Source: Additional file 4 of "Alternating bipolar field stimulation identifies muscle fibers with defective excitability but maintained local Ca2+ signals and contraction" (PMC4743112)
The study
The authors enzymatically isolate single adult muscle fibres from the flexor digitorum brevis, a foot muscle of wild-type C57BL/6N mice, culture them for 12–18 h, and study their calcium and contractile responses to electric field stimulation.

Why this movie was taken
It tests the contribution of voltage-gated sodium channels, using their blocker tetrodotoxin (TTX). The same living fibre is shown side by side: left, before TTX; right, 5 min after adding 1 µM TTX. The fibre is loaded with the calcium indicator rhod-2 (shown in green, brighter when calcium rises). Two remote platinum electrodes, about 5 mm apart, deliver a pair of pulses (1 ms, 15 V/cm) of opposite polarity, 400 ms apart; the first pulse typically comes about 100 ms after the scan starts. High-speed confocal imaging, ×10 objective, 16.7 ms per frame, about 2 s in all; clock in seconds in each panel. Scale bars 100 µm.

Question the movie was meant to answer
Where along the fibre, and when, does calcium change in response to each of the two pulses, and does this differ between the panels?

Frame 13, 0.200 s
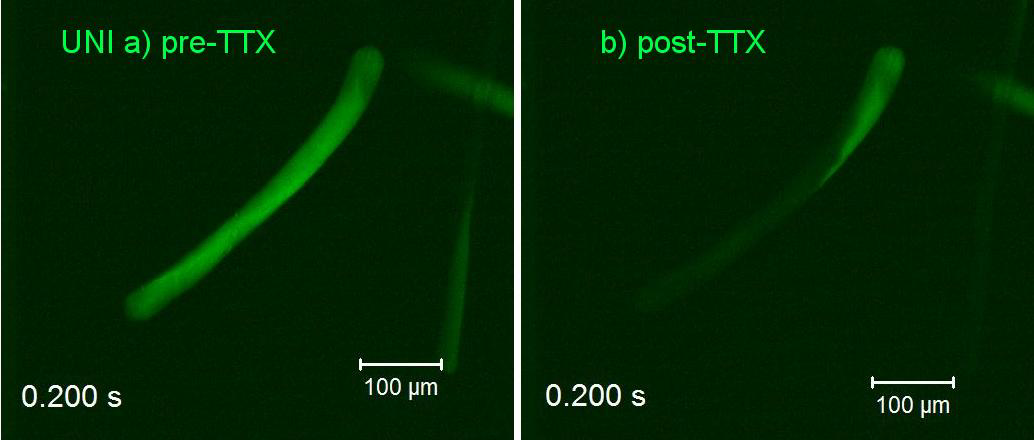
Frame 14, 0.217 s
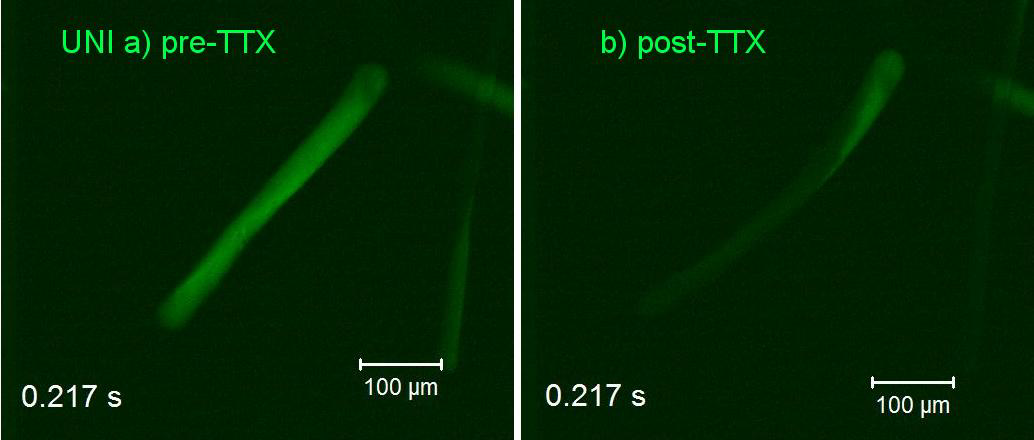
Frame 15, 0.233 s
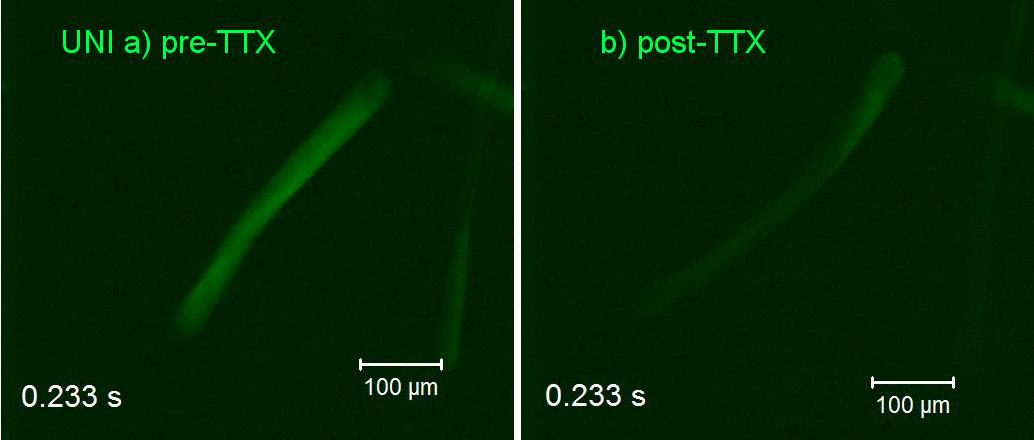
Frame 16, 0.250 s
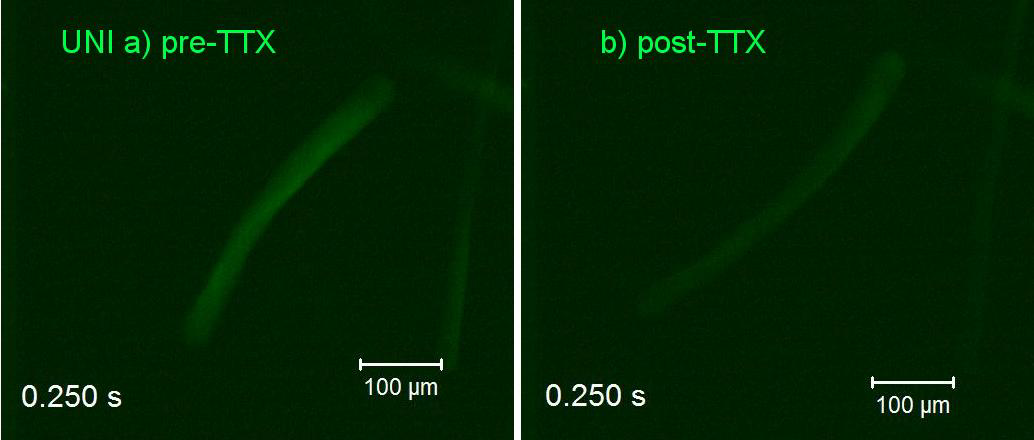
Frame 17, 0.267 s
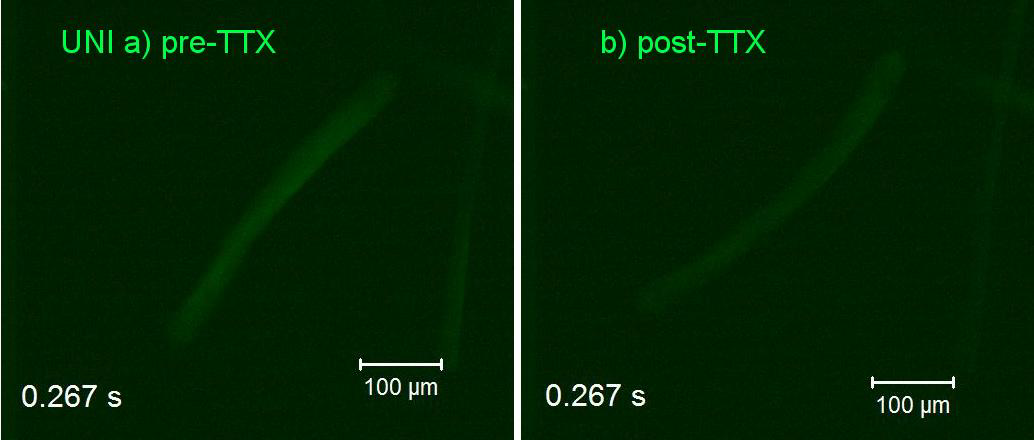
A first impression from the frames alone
The same fibre bows in opposite directions in its two full-length twitches, following pulse polarity. Seen: at the first pulse (frames 13-17) the untreated fibre straightens and then bows opposite to its resting curve. At the second (frames 37-42) it deepens its resting curve. Calcium rises end to end both times, with similar early shortening (about 8% per frame, from the notes). After TTX the two releases run along the outer edge and then the inner edge, and the cell bends slightly in the same two senses. Known: an action potential is usually treated as activating a fibre's cross-section almost uniformly, so field polarity should not matter once the spike has fired. Inference: even with a propagating spike, the side facing the cathode may release more calcium, or release it earlier, than the side facing the anode, so field stimulation would leave a transverse imprint on force. Measures of shortening based on tip distance would then mix bending with sarcomere shortening. A fixed slack or a fixed attachment does not easily explain the reversal, although mechanical history from the first twitch might.

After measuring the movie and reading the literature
One muscle fibre bends oppositely in two twitches
One mouse muscle fibre, of five measured that lit up along their visible length with both pulses, bent one way in its first twitch and the other way in its second after a pulse of opposite polarity; why is untested, but an uneven effect of the electric field on its two sides fits.

The tests that would establish the cause have not been done: swapped order, two pulses of the same polarity, and line scans with sarcomere lengths at both edges. In this movie order and polarity cannot be separated. What follows is one fibre of five.

The observation itself is clear. At rest the untreated fibre is a shallow arc (sagitta about 22 px). The first pulse straightens it and bows it the other way, to -21 px at frame 16; the second deepens the arc to +47 px at frame 40. Shortening along the arc is about 6-7% over two frames in both, and starting shapes are close (22.3 and 19.5 px).

The TTX panel offers a clue. Without sodium spikes, the first pulse activates the upper end and a strip on the outer, convex edge; the second activates the lower end and a strip on the inner edge. Shortening the outer edge would straighten the arc and shortening the inner edge would deepen it, which are the two bows seen before TTX. In TTX the bends have the same senses but are only 1.5-3 px.

Does the preference survive when the fibre spikes? The balance between sides does differ: pulse 1 over pulse 2 is near 1.0 on the inner half and reaches 1.12 on the outer half in the first bright frame. But the bend itself may cause this. Some frame pairs show large bends with almost no change in the index, others show small bends with changes of 0.02-0.04, enough to account for the whole 0.05 shift. The index at pulse 1 is also barely above rest. So the calcium evidence is suggestive only.

The other fibres count against a general rule. None of four reversed its bow. A straight fibre shows no index shift (0.167 and 0.165). Two curved neighbours show a small shift of the same sign yet bend the same way in both twitches. Those neighbours do argue that order alone need not reverse a bow.

The most likely reading, at about 45%, is that the field lay partly across this fibre and helped its cathode-facing side. The field axis is inferred from edge strips and neighbours, and conflicts with the signs drawn in the figures and perhaps with the orientation given in Methods.

The paper reports end-to-end versus end-only calcium and symmetric twitches; I found no bowing or side bias in what I read. Fig 1a seems to show this fibre with the order reversed, which would favour polarity if it is a separate recording, but its panels may be swapped. Five short searches found no precedent; the source is the only paper opened.

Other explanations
1) Pulse order / history of twitch 1 (20%). This movie cannot exclude it. Against: starting sagittas are close (22.3, 19.5 px), and two curved MOESM5 fibres given the same order bend the same way twice (kappa -5.05 vs -4.91; sagitta 31 -> 15 and 31 -> 12 px).
2) Bending or roll creates the calcium asymmetry, not the reverse (40% for the calcium part; does not itself explain the bow). For: the index follows the bend in places: f14->f15, 9 px, +0.035; f38->f39, 5 px, -0.023; rest 22.3->19.5 px, +0.019; MOESM5 left fibre f13->f14, 5 px, +0.038 and f37->f38, 4 px, +0.028. At such slopes the 12 px difference between f13 and f37 could yield all of the 0.05 shift. Against: f13->f14, 18 px, only +0.013; f37->f38, 11 px, 0.000; MOESM5 lower fibre, 16 px, +0.015. Undecided.
3) Attachment or slack (15%): a fixed constraint predicts one bend sense, as in the MOESM5 neighbours; with end-first activation or sticking it might reverse.
4) Wave starting from opposite ends, with uneven timing (10%): not resolved at 60 frames/s; does not predict a side bias.
5) Direct field force on the cell (<2%): the pulse lasts 1 ms, the bend peaks about 50 ms after the first bright frame, and the TTX fibre in the same field hardly moves.

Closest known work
PMC4743112 (source; the only paper opened): same fibre type and very probably the same fibre in Fig 1a. Same: polarity selects which end responds without sodium spikes. Left as new: the opposite bow of one spiking fibre in its two twitches, and the edge strips under TTX that match it.
Search openings only, not opened: PMC6282940 (transverse field depolarizing axon membrane, computed; no calcium or contraction); PMC8588460 (asymmetric uptake at poles of electroporated myoblasts); PMC10163276 and PMC8730720 (action potentials and calcium in mouse fibres; nothing on sides in the openings).
From memory, untested: cathode-side local activation of single frog fibres; transverse-field polarization of single heart cells. Five keyword searches (31, 32, 35, 36, 39) found no report of bow reversal; this is a weak search of open-access titles and abstracts.

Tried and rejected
Midlines on single dim rest frames were noisy, so averaged rest frames were used (11, 28). In a check the main-fibre rest fit locked onto the scale bar (L 118) and its frames 17 and 41 fits were truncated; the first post-TTX straightening (27) failed the same way; redone with the bar masked (28, 33). First tracing of MOESM5 neighbours hit the panel border (33), redone (38); second-pulse values in panels b and c rest on 2-9 grey levels and were ignored. MOESM5 panel c neighbours hardly answer pulse 2, so they are not controls there. Edge bias in the MOESM3 ALT fibre and the zero-sodium fibre gave mixed or same-sign centroid shifts (27): no clean support for edge reversal outside this fibre. My earlier claim that bending barely moves the index used only the favourable frame pairs; with the others added it is withdrawn.

